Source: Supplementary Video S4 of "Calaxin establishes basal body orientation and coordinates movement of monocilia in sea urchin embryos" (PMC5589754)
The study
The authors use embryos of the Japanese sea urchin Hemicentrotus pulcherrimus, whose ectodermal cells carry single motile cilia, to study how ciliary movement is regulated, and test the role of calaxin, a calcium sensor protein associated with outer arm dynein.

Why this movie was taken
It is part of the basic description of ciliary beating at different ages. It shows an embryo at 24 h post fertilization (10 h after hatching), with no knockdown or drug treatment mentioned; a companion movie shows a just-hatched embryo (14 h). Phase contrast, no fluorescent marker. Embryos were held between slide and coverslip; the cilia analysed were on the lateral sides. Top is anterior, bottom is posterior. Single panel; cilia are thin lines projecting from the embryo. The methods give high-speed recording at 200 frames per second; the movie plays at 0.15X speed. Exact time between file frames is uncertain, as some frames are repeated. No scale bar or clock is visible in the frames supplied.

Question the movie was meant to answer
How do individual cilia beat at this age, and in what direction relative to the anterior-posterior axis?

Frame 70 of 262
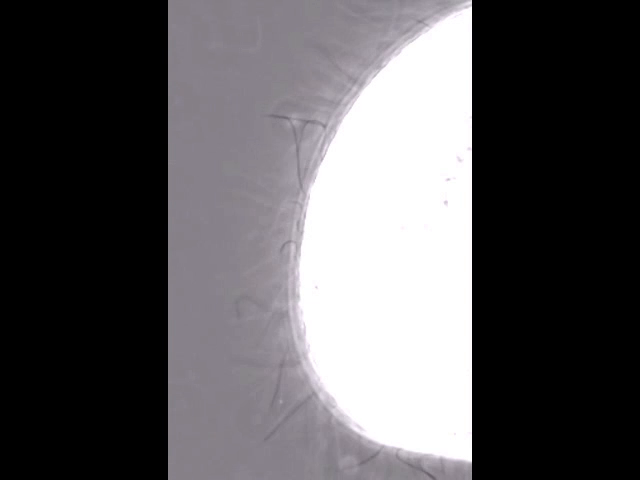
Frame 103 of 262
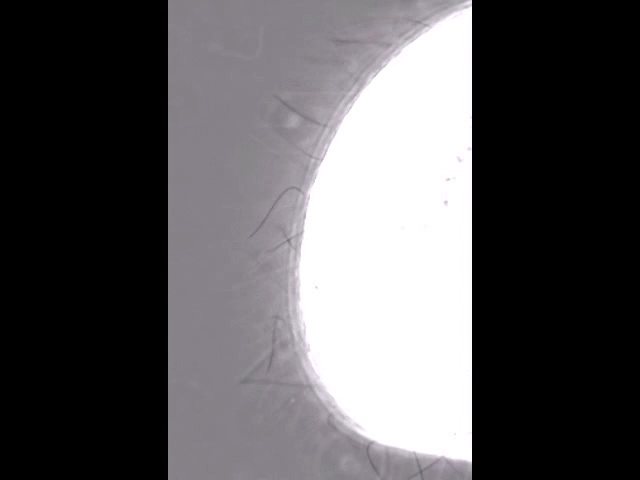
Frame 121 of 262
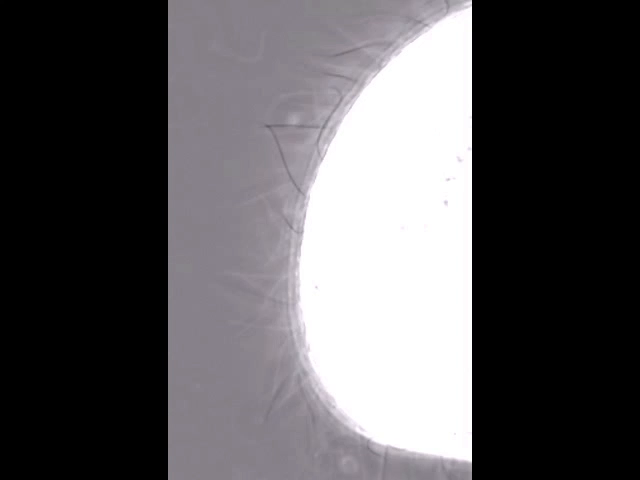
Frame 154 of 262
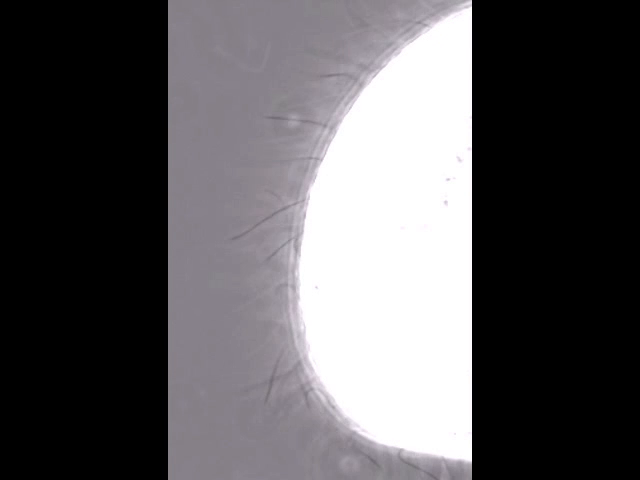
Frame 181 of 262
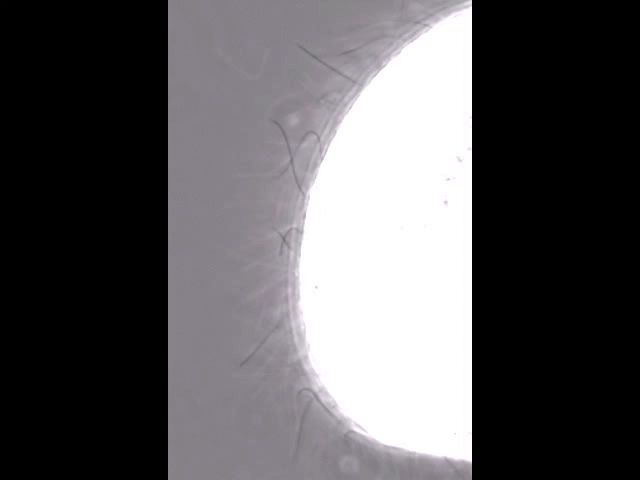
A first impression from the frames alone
Each visible release of the slow cilium follows its posterior neighbour's recovery bend sweeping across its base. Seen: the fast cilium's hook lies over the base of the extended slow cilium near frames 70-74, 118, 163-170, 207-211 and 236. The slow cilium bends into recovery soon after, by about 82, 126, 177-181, 214 and 244. Fast recoveries in between (near 96, 141, 185) arrive when the slow cilium is recovering or pointing anteriorly, and release nothing. Note 7 raised this for one event; it recurs over about five beats. Inference: a folding cilium may trip a nearly balanced, late-stroke axoneme by contact or local anterior flow. That would make recovery a local trigger passed to the next anterior cell and would give a 2:1 rhythm without equal intrinsic rates. A steady phase relation with no causal role could give the same order, and timing is good to about 3 frames at best.

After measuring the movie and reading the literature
One cilium's pauses keep step with its neighbour
In one sea urchin embryo a slow cilium folded back 13–29 ms after its faster neighbour's bend swept past its base in 6 of 6 beats, but in a younger embryo 2 of 7 such fold-backs came with no visible sweep, so the order looks like shared timing rather than a trigger.

The decisive test, stopping or removing the fast neighbour, cannot be done on this file. The nearest natural version, in a younger embryo, went against a trigger.

The first reader saw a slow cilium (S) on the side of a 24 h sea urchin embryo start its recovery stroke soon after its faster posterior neighbour (F) folded across its base, and proposed that the fold trips the release. Most of that order is real. The file holds 88 distinct images, probably 5 ms apart. Tracing every shaft gives 6 releases, all 6 following a sweep by 13–29 ms, and 4 sweeps that meet S elsewhere in its cycle and release nothing.

Three details fail. In 1 of 6 events S is in mid stroke and never pauses. The rhythm is not a steady 2:1: S intervals fall from 17 to 10 images while F stays near 8. And the longer mid-lateral cilium crosses S just before 4 of 6 releases.

The statistics are thin. Release phase is concentrated in F's cycle (p = 0.02–0.04, n = 6), but the hook crossing is no better a reference than other moments of F's beat (p = 0.46). S does not fold when swept: in 5 paused beats it resumes its swing between half an image before and 2.7 images after the crossing, and folds later, at 182 ± 2° in all 6. Its late-stroke speed follows F's phase (R² = 0.45, p about 0.007), but also partly other neighbours'. The same modulation was not significant in the mid-lateral cilium (p = 0.08).

In the 14 h movie (S3), an upper cilium releases 7 times. Five releases follow its lower neighbour's sweep by about 4–6 images. The neighbour then stands extended from about image 30 to 44, and the upper cilium still releases at 37 and 45. So in that pair a visible sweep is not required. Unseen cilia remain possible, the axis is unclear and coordination is looser at that age. In S7, a 24 h control, no pause was seen.

What is seen, then, is one cilium whose late stroke stalls and advances in step with a neighbour. That flow or brushing contact does this, and that S switches at its own angle, is inference. The paper does not report neighbour timing. Fluid locking of unequal flagella with waveform change and slips is established in Volvox. The remainder is a small new example.

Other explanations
1. F's recovery bend triggers S's release by contact or flow (the reader's idea): about 0.12. For: 6 of 6 releases follow a sweep within 13–29 ms, and S moves on near the hook crossing. Against: lag spread about 40% of F's cycle, no tighter than for other F phases (p = 0.46); S keeps swinging for some images before folding; in 2 of 5 paused beats S resumes half an image before the crossing (within error); the last sweep meets S in mid stroke; 2 of 7 releases in S3 need no visible sweep.

2. The long cilium M drives S: about 0.08. For: tip crossing just before 4 of 6 releases; M's phase explains some of S's speed. Against: S releases at u72 with M still extended; release phase p = 0.3.

3. Coincidence, or an intrinsic pause merely in phase: about 0.25. For: F sweeps every 8 u, so any release falls within 8 u of one; n = 6; several pairs were tested, uncorrected. Against: speed against F phase, p about 0.007.

4. Artefact of repeated frames or mistaken cilium: rejected; shafts were traced through the distinct images. Unseen out-of-focus cilia cannot be excluded in either movie.

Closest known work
PMC4113993 (opened in passages) is nearest. Same: two Volvox flagella on separate cells phase-lock through fluid alone despite unequal intrinsic frequency (up to about 10%), change waveform when close, and slip at intermediate distance. Differs: isolated algal pairs, near 1:1, no late-stroke stall.

PMC10556628 (opened in passages), model: near-field flow can make coupling one-sided, so a cilium is affected more by the neighbour on one side. Differs: theory, no contact trigger.

PMC3973360 (opened in passages), Chlamydomonas: locking with slips; least synchronized at the power-to-recovery transition. Differs: both flagella belong to one cell.

PMC4528573 (not opened, abstract): Volvox metachronal waves with periodic phase defects. PMC9940908 (not opened): local synchronization in zebrafish multiciliated epithelia.

Left as new: only the description of one embryonic monocilium whose late stroke stalls and resumes in step with a neighbour beating up to twice as fast. Searches found no paper describing it; older paywalled ciliary mechanics was out of reach.

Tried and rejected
Repeated frames: removed. Hook identity: in frames 61–70 and 106–118 M's and F's hooks both lie near S's base, so static frames mislead. Special lag from the hook crossing: not found (p = 0.46). S release against P or M: p about 0.2–0.35. A against S, F or P: p 0.4–0.9. M release against F or P: R = 0.64–0.69 but p = 0.12–0.5, n = 5. M speed against F phase: p = 0.08; against P phase: p = 0.66, so the late-stroke modulation is not shown in a second cilium. The control measure works: F against P, p = 0.009. All p values are uncorrected.

Not possible here: removing or stopping F, measuring flow, hundreds of beats, faster frame rate, knowing depth.

